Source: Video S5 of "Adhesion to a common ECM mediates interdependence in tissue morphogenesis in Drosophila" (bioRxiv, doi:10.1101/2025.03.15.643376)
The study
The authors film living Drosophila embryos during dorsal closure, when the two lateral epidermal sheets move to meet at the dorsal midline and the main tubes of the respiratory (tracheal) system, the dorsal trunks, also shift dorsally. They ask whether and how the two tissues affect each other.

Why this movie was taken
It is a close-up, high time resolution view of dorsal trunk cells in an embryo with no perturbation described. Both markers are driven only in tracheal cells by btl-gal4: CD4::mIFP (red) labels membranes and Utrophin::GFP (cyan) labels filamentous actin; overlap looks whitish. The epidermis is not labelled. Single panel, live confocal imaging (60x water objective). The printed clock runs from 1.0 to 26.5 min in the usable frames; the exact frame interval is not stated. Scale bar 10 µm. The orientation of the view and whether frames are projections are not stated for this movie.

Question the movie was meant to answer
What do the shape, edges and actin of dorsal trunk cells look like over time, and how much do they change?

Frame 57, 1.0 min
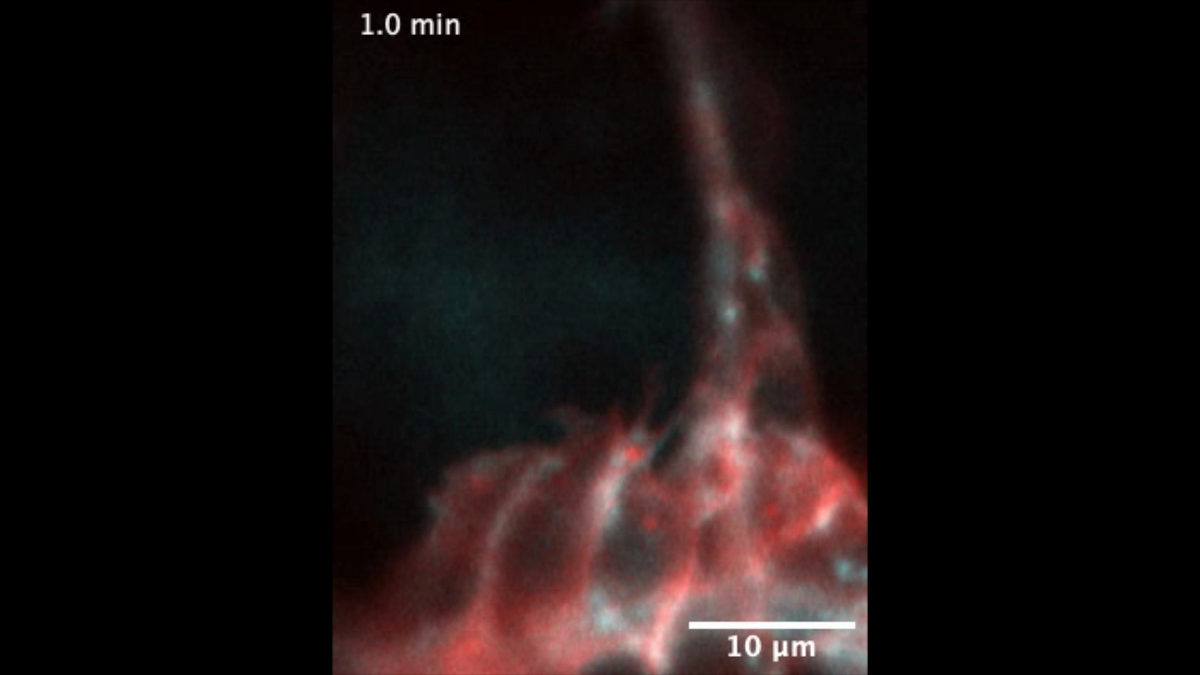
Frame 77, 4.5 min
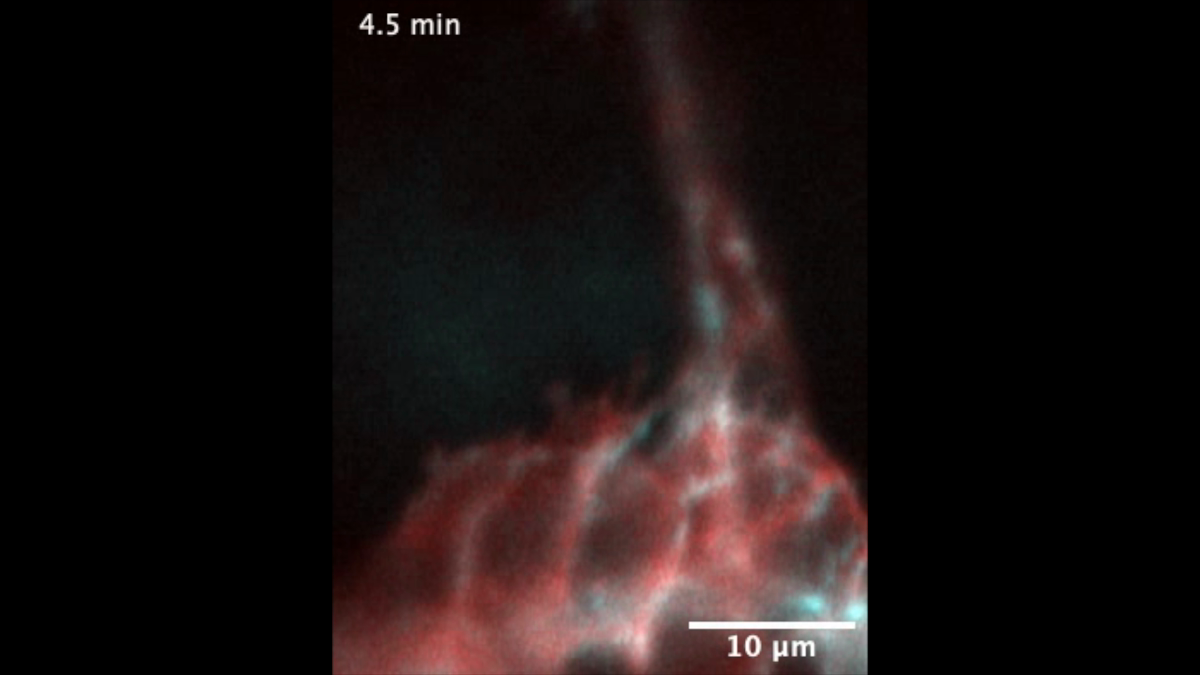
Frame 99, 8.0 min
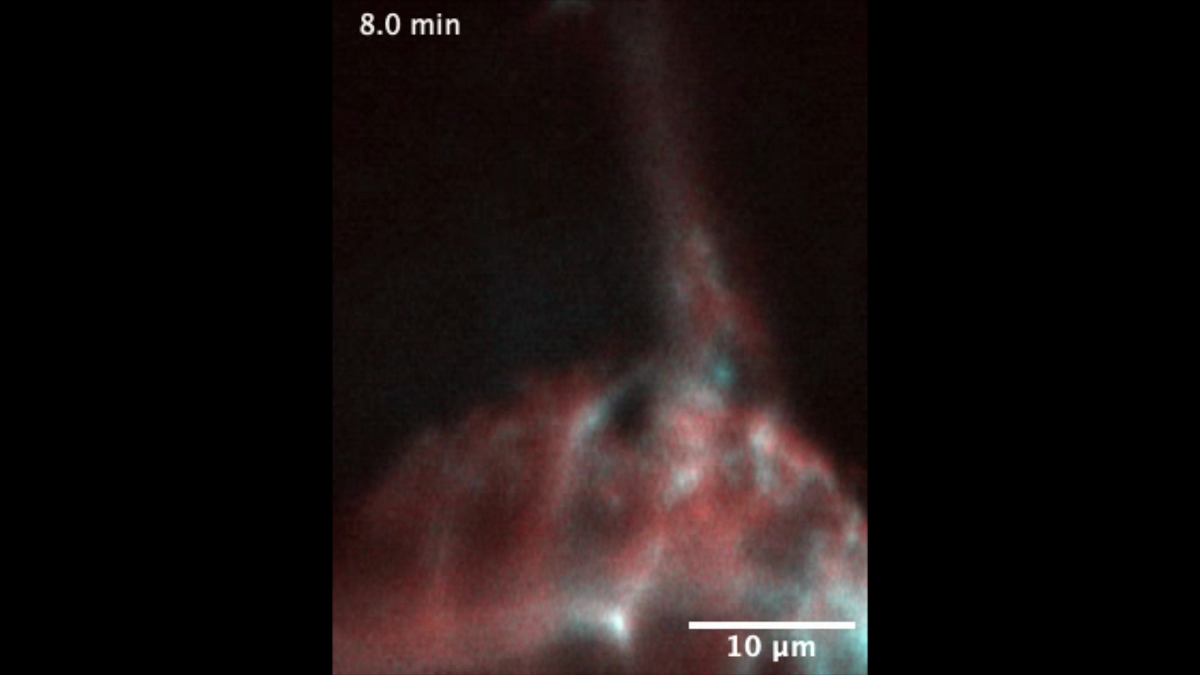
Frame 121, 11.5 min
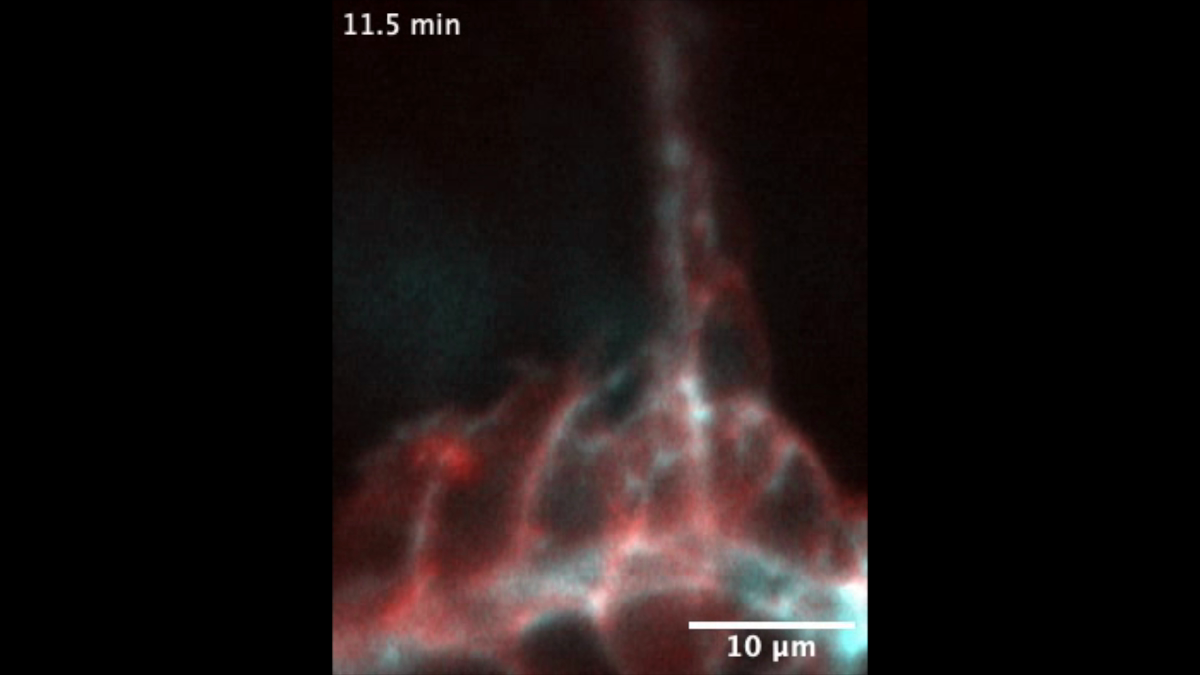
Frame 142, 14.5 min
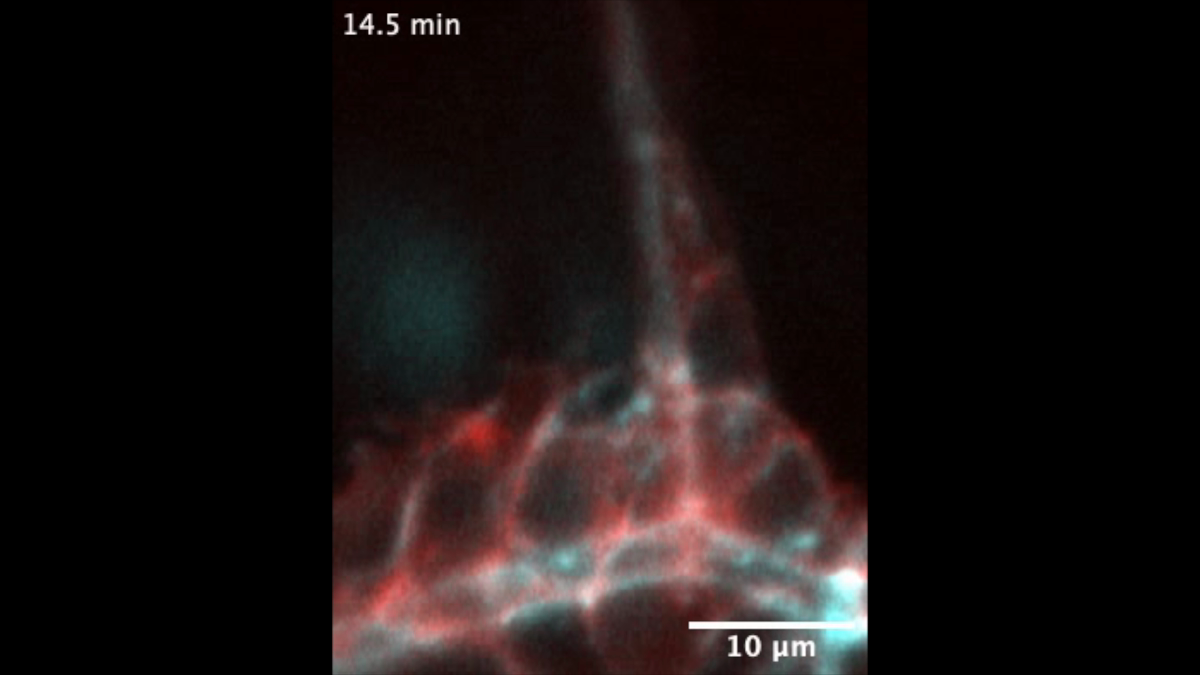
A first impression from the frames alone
A trunk cell keeps a spiky basal edge at one fixed site while the trunk travels about 8 µm. Seen: short CD4::mIFP-rich projections, at most a few micrometres long, sit on the same cell beside the branch base whenever focus is good (1-4.5, 12 and 17-22 min). The edge stays within about 1 µm of its place relative to the branch base, and no lamellipodium forms. Utrophin::GFP at nearby contacts rises and falls within minutes. Known: exploratory filopodia and lamellipodia usually turn over within minutes. Inference: the projections are more like anchors or retained contacts with epidermis, matrix or another unlabelled tissue than crawling protrusions, and could couple trunk movement to its surroundings. Soft focus at 8-10 and 24-26.5 min means that only the site, not each projection, is followed for the whole movie.

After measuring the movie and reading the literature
Airway trunk cells keep long-lived spiky edges
In one fly embryo, a cell of the main airway tube keeps an outward bulge while the tissue shifts several micrometres, and small spikes on it and later on its apparent neighbour last from several to about twelve minutes, which the authors already report as stable anchoring protrusions.

What cannot be tested comes first: this movie labels only tracheal cells and supplies no z-stacks, so it cannot show what the spikes touch or whether they pull. One embryo and one site were measured.

During dorsal closure the main airway tube shifts dorsally. The first reader saw a trunk cell that keeps a spiky outer edge while the trunk moves about 8 µm, and proposed that the spikes are anchors.

The structure is real. Thin projections 1-1.6 µm high occur at the site in 9 of 9 distinct images at 1-5 min, at the default setting. The tissue moves 6-8 µm in the frame, though drift correction was applied and no fixed reference exists. Projections are fairly long-lived: 5 of 12 tracked detections last at least 4.5 min and the longest 12 min; the other seven last 1 min or less. These are minimum lives; focus loss at 6-10 min interrupts them, as artificial blurring reproduces.

I had first read a fast fall in edge correlation as turnover within two to four minutes. A check went against that: allowing for sideways misalignment raises the early correlation to 0.84 at 2 min and 0.72 at 4 min. Later correlations fall further, to 0.33 at 7 min, close to the 0.34 null, so slower remodelling remains possible.

Two parts of the observation fail. The distance to the branch base changes by about 2.4 µm. And at 15-22.5 min the site is mostly a smooth lobe, spiky in 5 of 16 images, whereas spikes appear in 16 of 16 a few micrometres away, on the apparent neighbour. All nine settings give this order, though the loosest leaves the site spiky in 11 of 16. A change of plane is a serious rival.

The anchor idea is the paper's own. The authors name 'protruding cells', cite this movie for 'very stable' protrusions, show trachea-tendon contacts by electron microscopy, and report recoil after cutting. Depleting tracheal integrin lengthens trunks and delays closure, but does not significantly change epidermis-trunk coordination (p=0.3674), so coupling by these spikes is supported by indirect evidence only. The published version repeats the claim. Muscle filopodia near tendon cells, by contrast, are lost as integrin attachments form.

The finding is therefore already in the source. What is left is a lifetime estimate and a possible, weakly supported shift of the spiky stretch between neighbouring cells (0.25). Rapid z-stacks with tendon cells labelled would decide it.

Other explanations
1. Exploratory filopodia that turn over within minutes. For: raw edge correlation falls to 0.23 at 3 min. Against: this was largely misalignment. Allowing sideways shift gives 0.84 at 2 min and 0.72 at 4 min early, 0.55 at 2 min and 0.33 at 7 min late; a reversed-profile null gives 0.34 and rigid noisy copies about 0.7-0.9. Tracks last up to 12 min. Likelihood 0.2.

2. Focus, tilt or plane change creates the apparent relocation of spikes. For: sharpness halves at 8-10 min; the lumen comes into view from about 11 min. Against: at 15-22.5 min neighbouring spikes are sharp. No z-stack, so not excluded. Likelihood 0.45.

3. Retraction fibres. Against: they point along the movement (upwards in frame), not behind. Likelihood 0.05.

4. Travel is mostly residual drift. For: no fixed label. Against: septum and base shifts differ by about 2.4 µm. Likelihood 0.25.

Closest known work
PMC13260368 (EMBO Rep 2026; opened by search terms): published version of the source. Same movie, same claim 'very stable', tension and adhesion model. Left as new: only numbers (minimum lives 4.5-12 min) and a possible shift of the spiky stretch to the apparent neighbour.

PMC6127725 (J Cell Sci 2018; opened by search terms): myotube filopodia near tendon cells are downregulated as integrin attachments form. Same: filopodia near tendon attachment. Differs: muscle, not trachea.

PMC6689027 (Nat Commun 2019; abstract in search only): filopodia lifetime correlates with myosin IIA and pulling sustains growth; cells overexpressing myosin X.

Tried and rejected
My own first reading, that spikes remodel in 2-4 min while only the lobe persists, is withdrawn: aligned correlations and tracking contradict it. Reading the 6-10 min loss as retraction: rejected by the blur control. Treating displayed frames as independent: rejected, 52 distinct images. Edge fixed within 1 µm: rejected. Contact with epidermis in S5: cannot be tested, epidermis unlabelled. Z-position of spikes: cannot be tested, no stacks. Scripts in checks failed and gave no usable measurements.

